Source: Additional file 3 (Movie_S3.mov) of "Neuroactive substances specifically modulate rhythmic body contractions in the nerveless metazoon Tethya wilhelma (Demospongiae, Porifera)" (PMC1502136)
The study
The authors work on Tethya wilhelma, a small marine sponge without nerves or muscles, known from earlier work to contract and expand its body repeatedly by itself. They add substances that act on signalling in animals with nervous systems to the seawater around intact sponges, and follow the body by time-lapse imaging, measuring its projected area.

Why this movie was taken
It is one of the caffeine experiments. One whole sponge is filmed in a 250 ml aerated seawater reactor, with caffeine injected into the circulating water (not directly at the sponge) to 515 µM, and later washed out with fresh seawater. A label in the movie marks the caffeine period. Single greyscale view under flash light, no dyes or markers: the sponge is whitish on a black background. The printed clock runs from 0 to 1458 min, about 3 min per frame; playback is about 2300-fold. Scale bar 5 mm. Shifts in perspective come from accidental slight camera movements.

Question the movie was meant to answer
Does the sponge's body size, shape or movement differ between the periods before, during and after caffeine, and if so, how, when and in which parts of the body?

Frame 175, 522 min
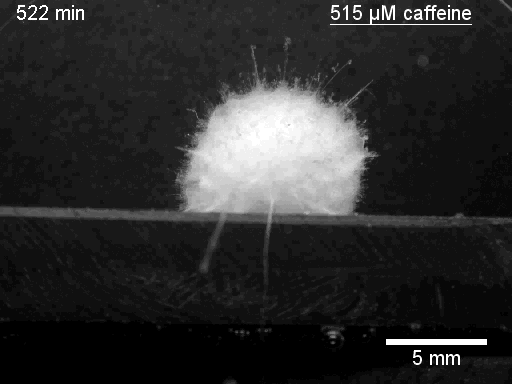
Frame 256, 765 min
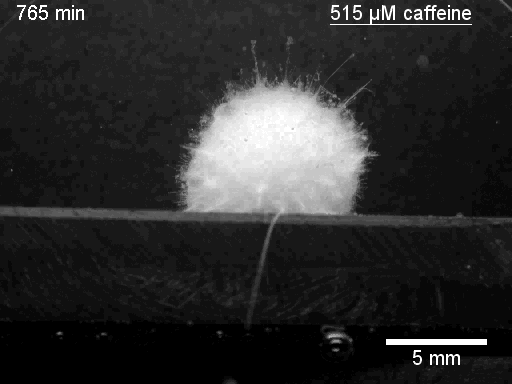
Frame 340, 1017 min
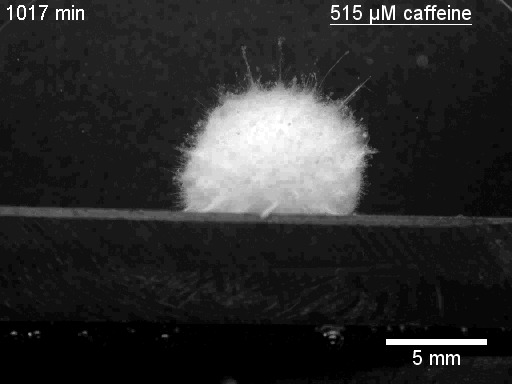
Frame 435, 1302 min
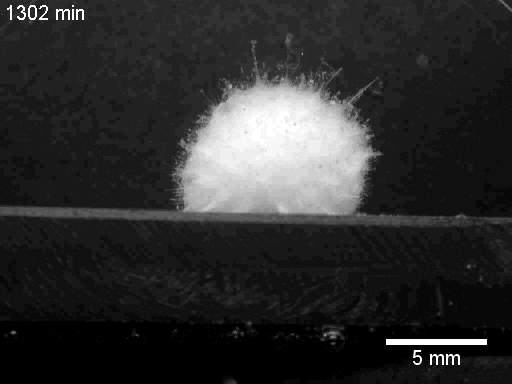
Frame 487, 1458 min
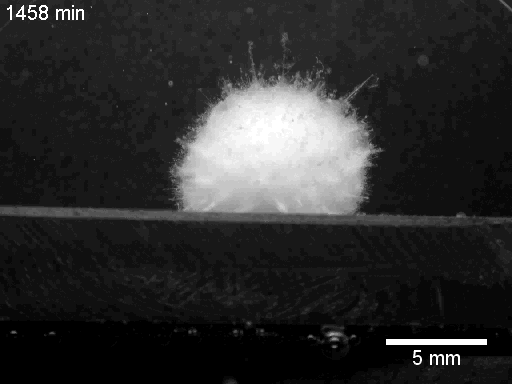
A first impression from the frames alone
Long thread retracts over more than two hours and becomes a brighter, stouter stub. The thread hangs nearly 5 mm below the support at first and about 1 mm by 912 min, with its root and a blunt tip kept. As it shortens it looks thicker and paler (831, 873 and 915 min) than the faint, tapering thread of the first hours. Inference: material is gathered into the remaining length rather than shed, as expected if cells or a contractile core pull in or pack down. Resorption at the tip alone would not obviously thicken the rest. Turning toward the camera could add some brightness.

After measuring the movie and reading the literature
Sponge threads thicken as they pull back in
A thin 5-millimetre thread hanging from a small sponge shortens over about three hours into a stub that is brighter and about one and a half times wider before vanishing, and threads on a second sponge also brighten as they shorten before any drug is added, so this looks like ordinary withdrawal rather than a drug effect.

Tethya wilhelma puts out slim threads, called body extensions, made of spicule bundles in a thin layer of tissue. The first reader saw one shorten into a stouter, paler stub under caffeine and proposed that material is gathered rather than shed.

What failed comes first. The reader's own test, constant width squared times length, is not met: it falls about threefold, and still about 1.9-fold after assumed corrections. My test of tilt by tip sharpness failed its control. The mechanism cannot be tested in a single unlabelled view.

The observation holds. The thread falls from 5.0 to 0.9 mm below the support between frames 253-262 and 307-314, then disappears at its root. Near the root its width rises from 0.17 to 0.26 mm and its brightness per length about threefold, with a dip on the way and a fall in the final stub. Background light is steady. Body contractions also widen the visible root, but the rise remains at matched body size. One detail is wrong: the thread was brighter in the first hours than just before it withdrew.

It repeats. I followed six shortening threads on three sponges. Brightness per length rises in five of the five measured, noisily in two; width was measured in two and rises overall in both. The sixth, in the nicotine movie, was judged by eye. Three other movies were not measured.

Caffeine is not needed for it. Two of the five measured threads, both on the cAMP-movie sponge, go through it by frame 102, with no drug label at frame 108. That is one sponge. Whether caffeine alters timing is untested.

The interpretation is half right. In the reported thread, total light first drops only 12% while length drops 30%, then it falls to under a fifth. A cAMP-movie thread shows a similar early stage; the second thread here does not, and two others are too scattered to decide. Tilt could mimic that early stage, though not the later widening with rising peak brightness. Material leaves the visible thread. No fragment is seen in the sampled frames, so passage into the body is the simplest inference. Cells pulling, a contractile core and sliding spicules are all untested.

The source paper names elongation and retraction of extensions as normal; I found no thickening there, and Fig. 3c plots only body area. A 2004 paper on extension types, cited in a check but unread, may already describe it. This is a measured detail of a known behaviour. The next step is two-angle filming with spicules visible.

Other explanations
1. Tilting towards the camera, about 10% as main cause. For: in frames 263-290 total light changes little while brightness per length rises, which tilt would also give. Against: later widening together with rising peak brightness, sustained shortening to disappearance, and the same trend in threads pointing in other directions. The tip-sharpness test of this rival failed its control (6.3 px versus 5.5 px in a visibly blurrier thread). Untested without a second view.

2. Shedding or resorption at the tip with the rest unchanged, about 5%. Against: near-root thickening and no fragment in the sampled frames of thread B. Not every frame was inspected.

3. Body movement exposing a different part of the root: a contributor, about 10% as main cause. For: width follows body area before withdrawal (rho -0.70, frames 1-60; -0.33, frames 85-240). Against: the rise survives area matching, and rho is only -0.20 (p = 0.09) in frames 253-322.

4. Caffeine as a necessary cause of threads withdrawing in this way, under 5% (a separate question from 1-3). The S7 upper and lower left threads go through it by frame 102, and no drug label is present at frame 108. Whether caffeine changes timing or rate is untested.

5. Light, codec or saturation: not supported as main cause; the block grey is steady and thread peaks are below saturation.

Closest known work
Nearest opened: PMC1502136 (in parts), which names elongation and retraction of body extensions as normal behaviour. Left as new: a measured rise in brightness per length (5 of 5 threads) and in width (2 of 2 measured) during shortening.
PMC2749020 (opened by keyword): extensions are megasclere bundles in a thin tissue layer; no retraction dynamics in the passages read.
PMC11851485 (opened by keyword): after X-rays, extensions are re-absorbed or broken off over weeks; no thickening in the passages read.
PMC3146823 (opened by keyword): actin knockdown; cites Nickel and Bruemmer 2004, 'Body extension types of Tethya wilhelma: cellular organisation and their function in movement', and Nickel 2006, 'Like a rolling stone'. Neither was read, and either could already describe this.
PMC4237394 and PMC11347921 (opened): no match for the words searched.
PMC9287330 (search result only, not opened): contractile module in Ephydatia.

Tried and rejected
The first tracer overran the tip into noise; its lengths are not used. A check crashed; a check replaced it with a flank-contrast stop. Thread B readings near frames 198, 225-228 and 250 are contaminated by the second thread. Tip sharpness as a test of tilt failed its control. Tip swing shrinks with length from frame 253 on (12, 5, 4, 3, 2 px) but was only 4-5 px before withdrawal when the thread was long, so it is not evidence. Constant width squared times length: tested, not met; the 2.5 px blur and 10 px hidden root are assumptions. S7 total light is scattered, e.g. 4.7k to 14.5k for the right thread within frames 172-196, and segmentation sometimes breaks the thread. S7 widths were not fitted. S1 was not measured; there, by eye, a short extension is already stout while it lengthens, so stoutness of a short extension may not be special to withdrawal.

